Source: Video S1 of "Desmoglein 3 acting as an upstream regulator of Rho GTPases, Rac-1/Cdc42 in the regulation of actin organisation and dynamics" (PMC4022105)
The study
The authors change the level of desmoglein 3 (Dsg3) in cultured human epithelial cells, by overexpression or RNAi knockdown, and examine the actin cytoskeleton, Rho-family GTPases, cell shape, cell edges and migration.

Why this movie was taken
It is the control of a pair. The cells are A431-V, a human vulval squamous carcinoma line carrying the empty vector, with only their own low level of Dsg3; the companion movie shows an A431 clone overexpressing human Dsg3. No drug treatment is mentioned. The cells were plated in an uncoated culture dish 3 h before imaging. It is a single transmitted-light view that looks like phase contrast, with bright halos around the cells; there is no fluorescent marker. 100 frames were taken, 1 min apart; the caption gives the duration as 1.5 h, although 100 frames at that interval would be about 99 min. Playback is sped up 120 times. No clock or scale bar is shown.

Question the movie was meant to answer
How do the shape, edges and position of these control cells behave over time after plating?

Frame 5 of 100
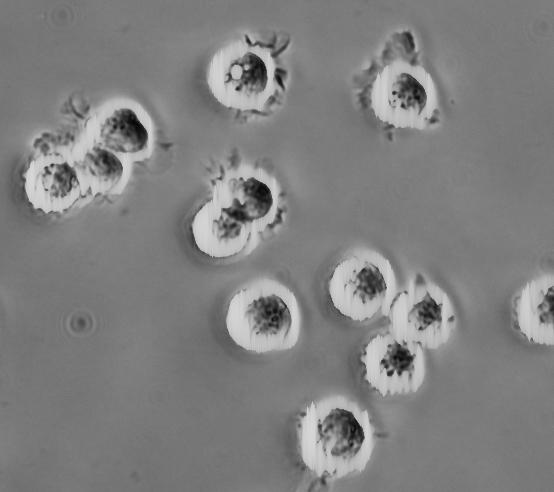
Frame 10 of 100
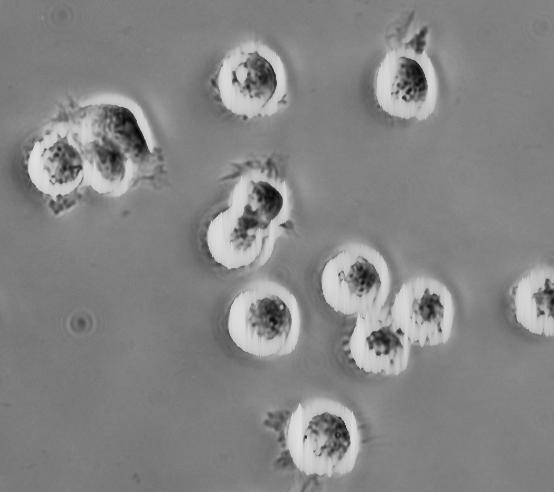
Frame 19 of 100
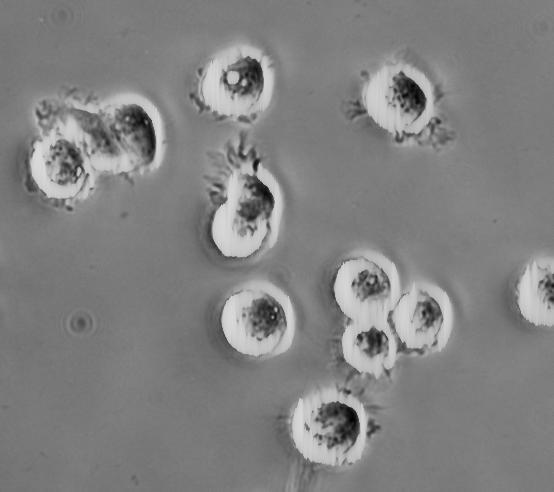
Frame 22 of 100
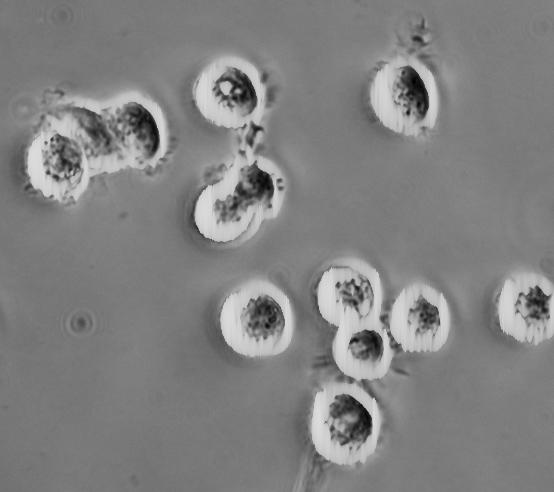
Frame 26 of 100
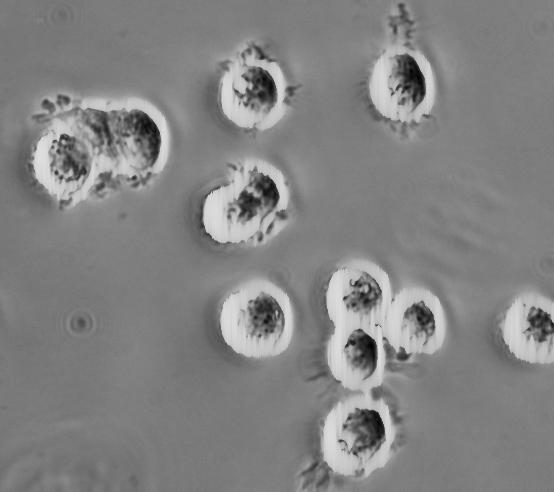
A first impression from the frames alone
Ruffling may circle the cell margin repeatedly, with a recurrence of roughly 15 minutes. Frames: ruffles sit on the underside at about frames 6, 19-20, 34-35, 49 and 63-64, at near-regular spacing. From about frame 26 they pass in one rotational sense: top (26), left (29-30), underside (34-35), top (40), left and top (43), lower left (47), underside (49), right (52), upper right (54), left (57), underside (63-64). The notes describe only one passage (52-57) and otherwise treat front switching as random. Between frames 12 and 19 the order looks opposite, and after about frame 69 it is unclear. Established: laterally travelling protrusion and actin waves occur in other spreading or unpolarized cells. Inference: an excitable actin zone with a refractory period may circulate because no adhesion pins a front. The timing was read by eye from sampled frames and could be coincidence.

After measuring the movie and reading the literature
Ruffles circled one rounded cell's edge repeatedly
In one of four tracked control carcinoma cells, a patch of membrane ruffling ran around the cell edge about three times in the same direction, about 14 minutes per lap, and the cell body swayed round in step, before the order broke down.

Three hours after plating, the control A431 cells are still round, and ruffles come and go at their edges. The question was whether, in the upper middle cell, ruffling travels round the edge in laps.

In that cell it does; it is 1 of 4 tracked control cells. Frame by frame, the active patch passes bottom, right, top, left and bottom again, from about frame 19 to 65. A polar kymograph shows diagonal bands, about 3.2 laps at 13.7 min, with 20 times more power counterclockwise than clockwise. A scan over all 45-frame windows gives p 0.018, and two surrogate tests give 0.0013 and 0.026. Against this, the step test over the whole record is not significant (p 0.07-0.09), sector autocorrelation is weak (0.04-0.36), the automatic peaks miss one underside visit, and the same surrogates gave low p for two cells with a poor signal, so they are liberal. By eye one clockwise lap came before frame 18, but its step test is not significant. After about frame 65 the order breaks down.

The dark cell interior orbits in the same sense at 14.5 min and its motion follows the ruffle direction. The vacuole stays on one side, so the cell is not spinning. Which drives which cannot be settled at 1-min sampling.

The behaviour is not general. The other isolated control cell does not circulate; the middle cell and the dividing pair could not be read. In the Dsg3-overexpressing movie one of three measured cells appears to circulate clockwise at about 18 min, without a surrogate test and with neighbours crossing its rim. That cell is well spread, which does not support the idea that missing adhesion frees the wave, though two cells cannot decide it. Excitability with a refractory zone is plausible and untested: nothing reports actin or Rac.

The paper does not describe it. It calls control membranes relatively inactive, from 3-min kymographs of selected regions, too short to show a 14-min lap. Lateral membrane waves in spreading cells are established (Doebereiner 2006, cited in PMC3305346), as are signalling waves along the edge of drugged amoebae (PMC6432713). What is left as new is small: repeated laps in one undrugged carcinoma cell, with its body moving in step. The test needed is faster imaging of many isolated cells with an actin or Rac reporter, with and without Rac inhibition.

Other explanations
1. Random restarts that look ordered: about 0.1. For: one cell; whole-record step test p 0.07-0.09; the same tests gave low p for cells with a poor signal (dividing pair 0.005 and 0.03, middle cell 0.10 and 0.035), so the nulls are liberal. Against: adjacent sectors followed frame by frame; 20:1 handedness; scan p 0.018; interior orbit.
2. Whole-cell spinning: about 0.02. Against: vacuole within 85 deg.
3. Body tilt drives the ruffles: about 0.15. For: the two are locked, and correlation is nearly flat from lag 0 to 2 (0.67, 0.72, 0.71). Against: ruffle direction best aligned with later body motion; weak at 1-min sampling.
4. Contact with the cell below sets the timing: about 0.1. For: contacts at 21-24, 38-42, 62-75. Against: order continues round the free sides.
5. Drift or segmentation artefact: <0.01.

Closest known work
Nearest opened: PMC3305346 (passages): Dictyostelium boundary waves with kymographs; it cites Doebereiner 2006 (not opened), "Lateral Membrane Waves Constitute a Universal Dynamic Pattern of Motile Cells", for wave-like protrusion common in slow cells, especially during spreading. Same: lateral waves along the margin. Left as new: repeated laps round one A431 cell, with an orbiting body.
PMC6432713 (opened, a check, passages): Ras-GTP and PIP3 waves along the periphery of Dictyostelium in latrunculin A and caffeine. Same: wave on a closed cell edge. Differs: signalling wave, drugged amoeba.
PMC7380942 (opened, a check, keyword passages): Rho GTPase waves in migrating cells; the passages returned showed no circulating wave.
From memory, not opened: rotating lamellipodium waves in keratocytes (Reeves 2018), circus movements of blastomeres; if as recalled, the same kind. Ten searches returned neither, nor an A431 case.

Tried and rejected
Segmentations of checks rejected (halo gaps, ruffles in the mask); a check kept the upper-middle cell in all frames. Upper-right cell: peak 0.17, p 0.65 and 0.89, no rotation, half a lap by eye. Middle cell: halo rim contaminates the ring; CW peak at the 25-min search limit; not trusted. Dividing pair: CW 20.5 min, p 0.005 and 0.03, but inactive then active, so not trusted; counted against the nulls. Right-hand group (R3): tracking failed, not counted. S2 round cell: ratio 1.4, no rotation; S2 lower left: CW 12 min, ratio 16.5, not tested, kymograph mostly fixed fronts. S2 large cell: mask lost or merged in 34 frames, neighbours cross its rim, no surrogate test. The interior track uses a window centred on the mask, so it is not fully independent. Strict 15-min clock rejected: about 14 min, three laps.

